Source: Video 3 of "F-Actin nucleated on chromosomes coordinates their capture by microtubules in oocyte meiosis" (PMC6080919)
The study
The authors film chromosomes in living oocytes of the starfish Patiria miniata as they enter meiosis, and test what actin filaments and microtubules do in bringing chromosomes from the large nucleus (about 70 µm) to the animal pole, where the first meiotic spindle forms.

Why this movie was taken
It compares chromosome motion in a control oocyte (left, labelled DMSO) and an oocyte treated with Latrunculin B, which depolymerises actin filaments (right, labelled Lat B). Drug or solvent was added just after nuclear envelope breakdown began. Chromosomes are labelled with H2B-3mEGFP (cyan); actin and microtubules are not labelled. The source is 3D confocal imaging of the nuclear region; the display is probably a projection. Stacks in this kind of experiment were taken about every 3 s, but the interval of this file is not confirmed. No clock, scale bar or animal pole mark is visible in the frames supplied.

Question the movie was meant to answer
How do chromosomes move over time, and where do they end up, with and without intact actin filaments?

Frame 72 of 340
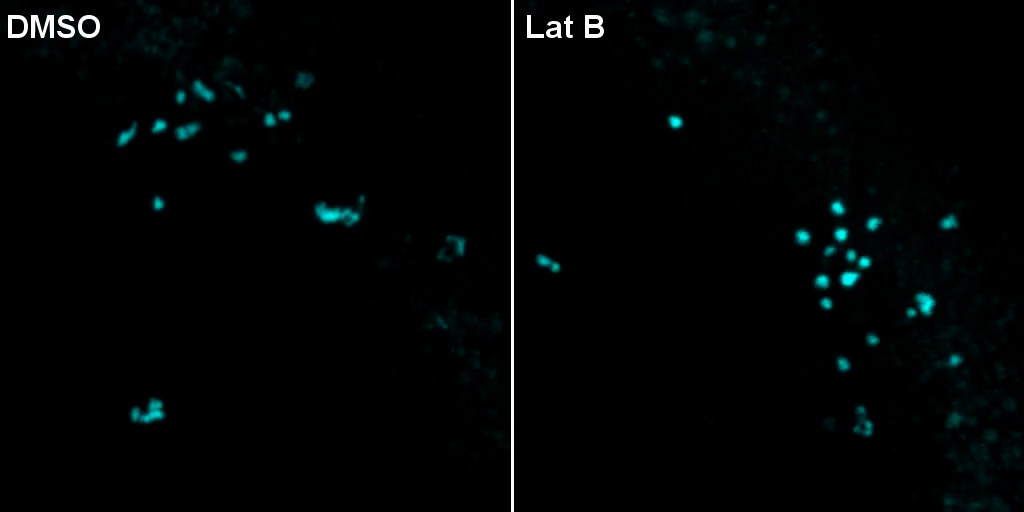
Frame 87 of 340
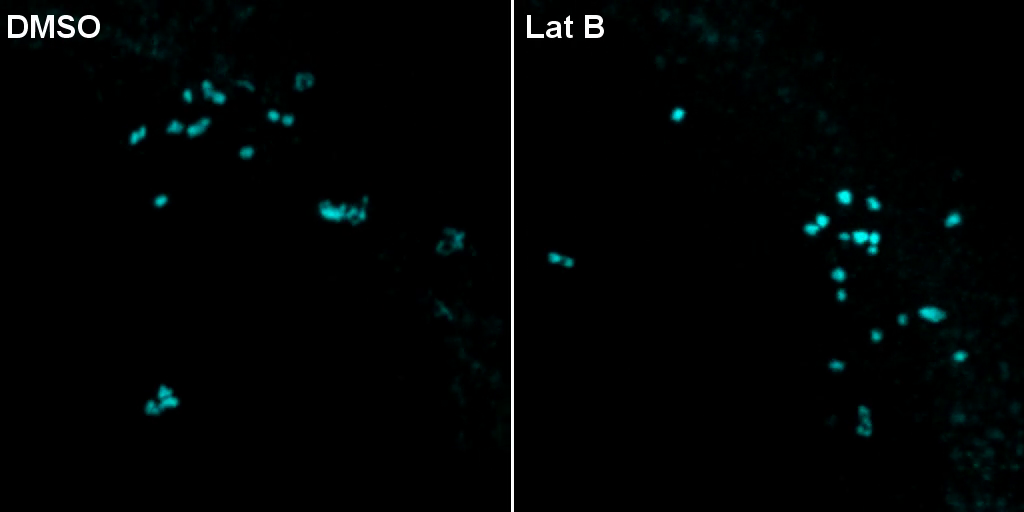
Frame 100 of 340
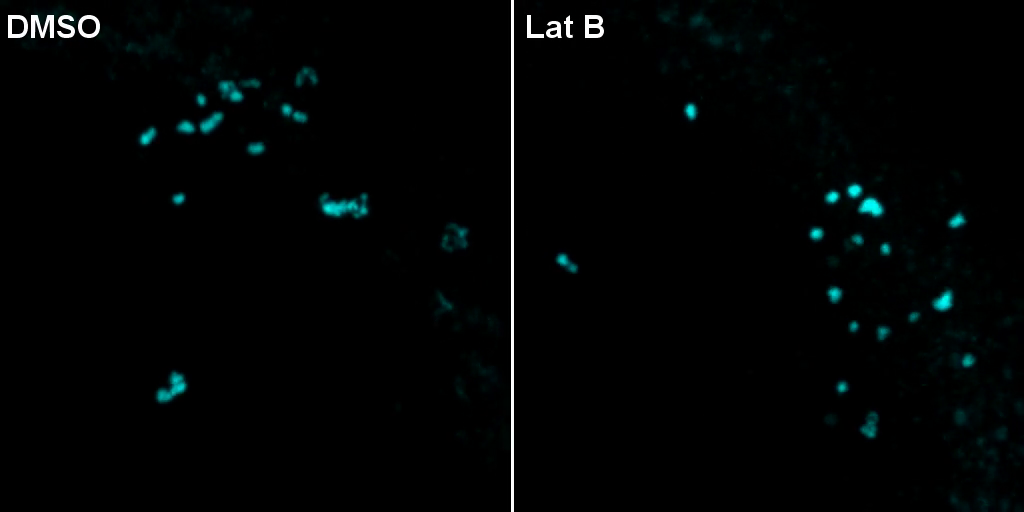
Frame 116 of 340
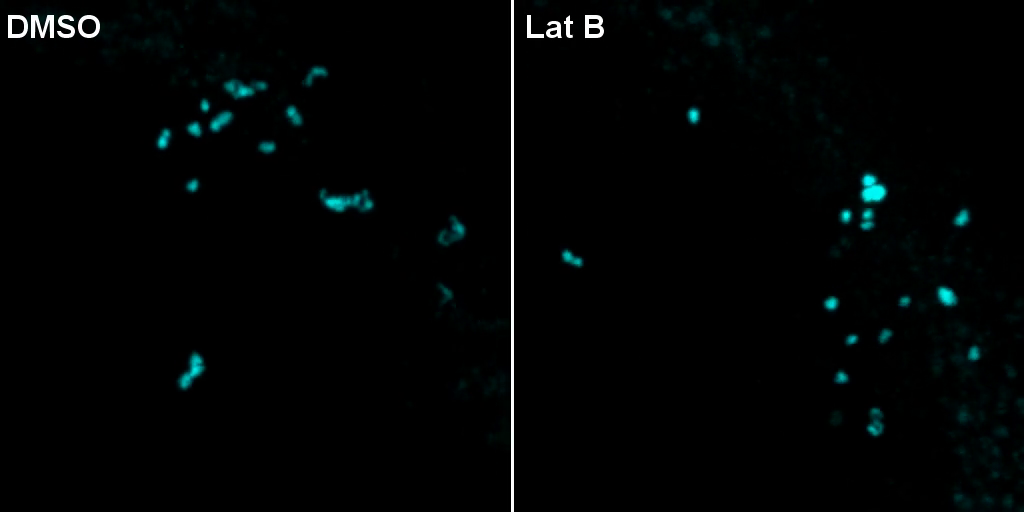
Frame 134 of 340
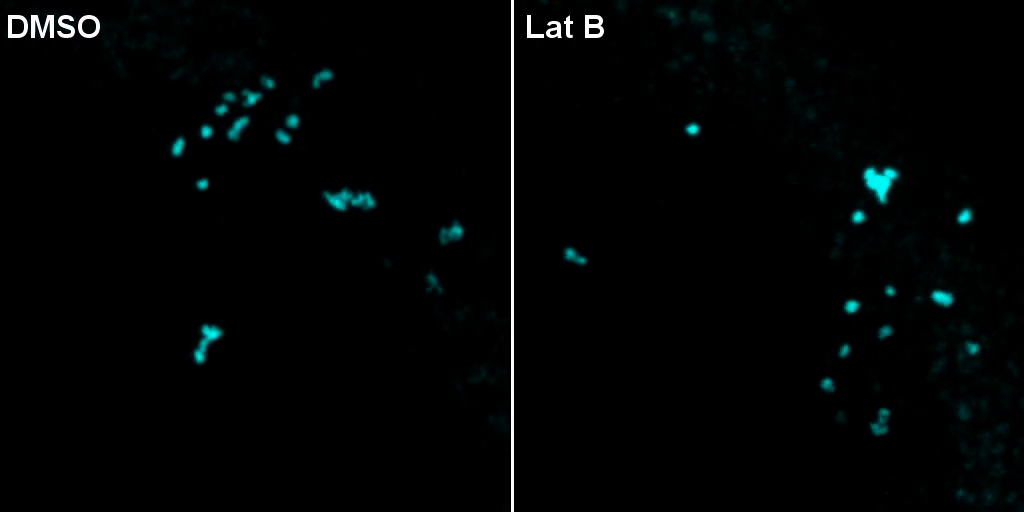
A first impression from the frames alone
Individual directed chromosome runs start about 90-100 frames earlier without intact actin filaments. Seen: Lat B chromosomes make separate runs toward one site from about frames 72-100, and a compact cluster exists by 134. The DMSO oocyte shows only smooth gathering until short hops near 146-162 and sustained runs from about 177-192. Known: microtubules from the pole have a limited reach, and actin contraction brings chromosomes to them. Loss of that delivery predicts stranded chromosomes, but not earlier capture of the others. Inference: actin may do a second job, holding back or timing capture, for example as a coat on chromosomes or a mesh that microtubules must penetrate. Different starting distances, or release of crowding by the early collapse, could also explain it.

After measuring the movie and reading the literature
Without actin, nearby chromosomes are caught early
When actin filaments are dissolved in a starfish egg, chromosomes close to the spindle site begin their fast runs some minutes earlier than in an untreated egg, which is exactly the result this paper was published to report.

Chromosomes in the large starfish oocyte reach the animal pole in two steps: slowly with a contracting actin network, then fast along microtubules. The first reader noticed that, with actin dissolved by Latrunculin B, the fast step seems to start earlier, and suggested that actin also holds capture back.

Two tests that a causal claim needs are missing. I found no experiment that blocks microtubules or dynein in Lat B oocytes, and the authors say that patches and network cannot yet be removed separately. The one other Lat B movie, Video 2, was not a clear repeat (0 of 1): its fast motion at 0-3 min overlaps actin collapse, and no later burst was detected.

In this one pair the observation is real. With the legend's 3 s step and 68 um field, I counted fast approaches among bodies 5-20 um from the collection site. In frames 70-100, 7 of 15 Lat B tracks ran and 0 of 14 DMSO tracks did; in frames 160-200, 12 of 17 DMSO tracks ran. Over 30 settings of speed, distance and site, Lat B always led in frames 70-100, though at the strictest by only 2 tracks to 0. First runs are offset by 67 frames and medians by 98; the authors' 3D capture points for this pair suggest about 60-70, so the reader's 90-100 is high. Fast Lat B motion at frames 34-69 is probably collapsing actin, which Latrunculin A is known to speed.

The interpretation is the paper's main claim. Figure 2 is titled 'An F-actin-dependent mechanism delays chromosome capture' and plots these oocytes. Over 13 pairs, mean capture is 6.16 min with Lat B and 9.21 min in controls. The authors reject the mesh: microtubules grow through it and chromosomes are pulled through. They favour the coat: Arp2/3 patches disappear at about 8 min as capture starts, and at about 4 min in Lat B. A simulation fits controls only with an early block. Two points fit less well: some chromosomes are captured while patch signal is still high, and in the phalloidin-stabilised oocyte captures come at about 13-30 min.

So removing F-actin bringing capture forward is well supported by the paper; steric block by patches is inferred from timing. Pig oocytes, which lack patches, respond the opposite way, so the claim is kept to starfish. This is a correct observation and a sound interpretation, but it is the published headline of the source paper and needs no follow-up as new.

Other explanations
1. Shorter starting distance in Lat B. For: most DMSO bodies start farther out, and only near bodies are caught in Lat B. Against: DMSO bodies already at 5-20 um make no runs before frame 130 (0/14, 0/19; 0-1 and 0-3 tracks over 30 settings). Depth is not visible in projection, so matching is imperfect; the paper's 3D scatter agrees. Sole cause about 5%; it may enlarge the shift.
2. Network mesh as barrier or tether. For: Lat B removes the network too; and in the phalloidin-stabilised oocyte captures come at about 13-30 min (Fig S2C, read by eye), much later than in controls, so stabilised actin slows something, though phalloidin may stabilise patches too. Against: microtubules penetrate the network, their lengths do not differ significantly with Lat B, and chromosomes are pulled through it. About 15%.
3. Fast motion is residual actin collapse. For: the likely cause of frames 34-69 here and of the early Video 2 motion; Latrunculin A speeds collapse about threefold. Against: runs at frames 72-160 are individual, staggered and end in one cluster, after actin structures are disrupted (2-3 min). About 5% for the later runs.
4. Projection, drift or display artefact. Against: median drift is at most about 1.9 um/min against runs of 5-12 um/min; 3D tracks agree. About 2%.

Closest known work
PMC6080919 (source, opened): same oocytes, same observation, same interpretation, with 13 pairs, patch imaging and a model. Nothing is left as new.
PMC5788506 (opened at keyword passages, eLife 2018): starfish network contraction; acute Latrunculin A speeds collapse about threefold and loses chromosomes; bears on the early Lat B motion; no early-capture result in the passages read.
PMC10014578 (opened at keyword passages, 2023): cites the starfish patches as blocking premature attachment; pig oocytes have no such patches, and cytochalasin D lowers kinetochore-microtubule attachment there.
PMC6080928 (commentary 'An actin shell delays oocyte chromosome capture by microtubules'): could not be opened; title seen in a check.

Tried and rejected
Distance to the final Lat B cluster position gave a false outward-then-inward motion because the cluster moves, so I used a moving site. Thresholding 12-frame slopes triggered on slow actin transport in DMSO; replaced by a 30 s, 5 um/min criterion. Blob count and radius of gyration cannot time Lat B runs because stranded bodies dominate. Video 2 tracking in projection did not show a clear early burst after the collapse. Changing cut-off, distance limit and site position did not remove the frames 70-100 difference but shrank it to 2 tracks against 0 at the strictest settings. A second literature search found only the source paper as a match.

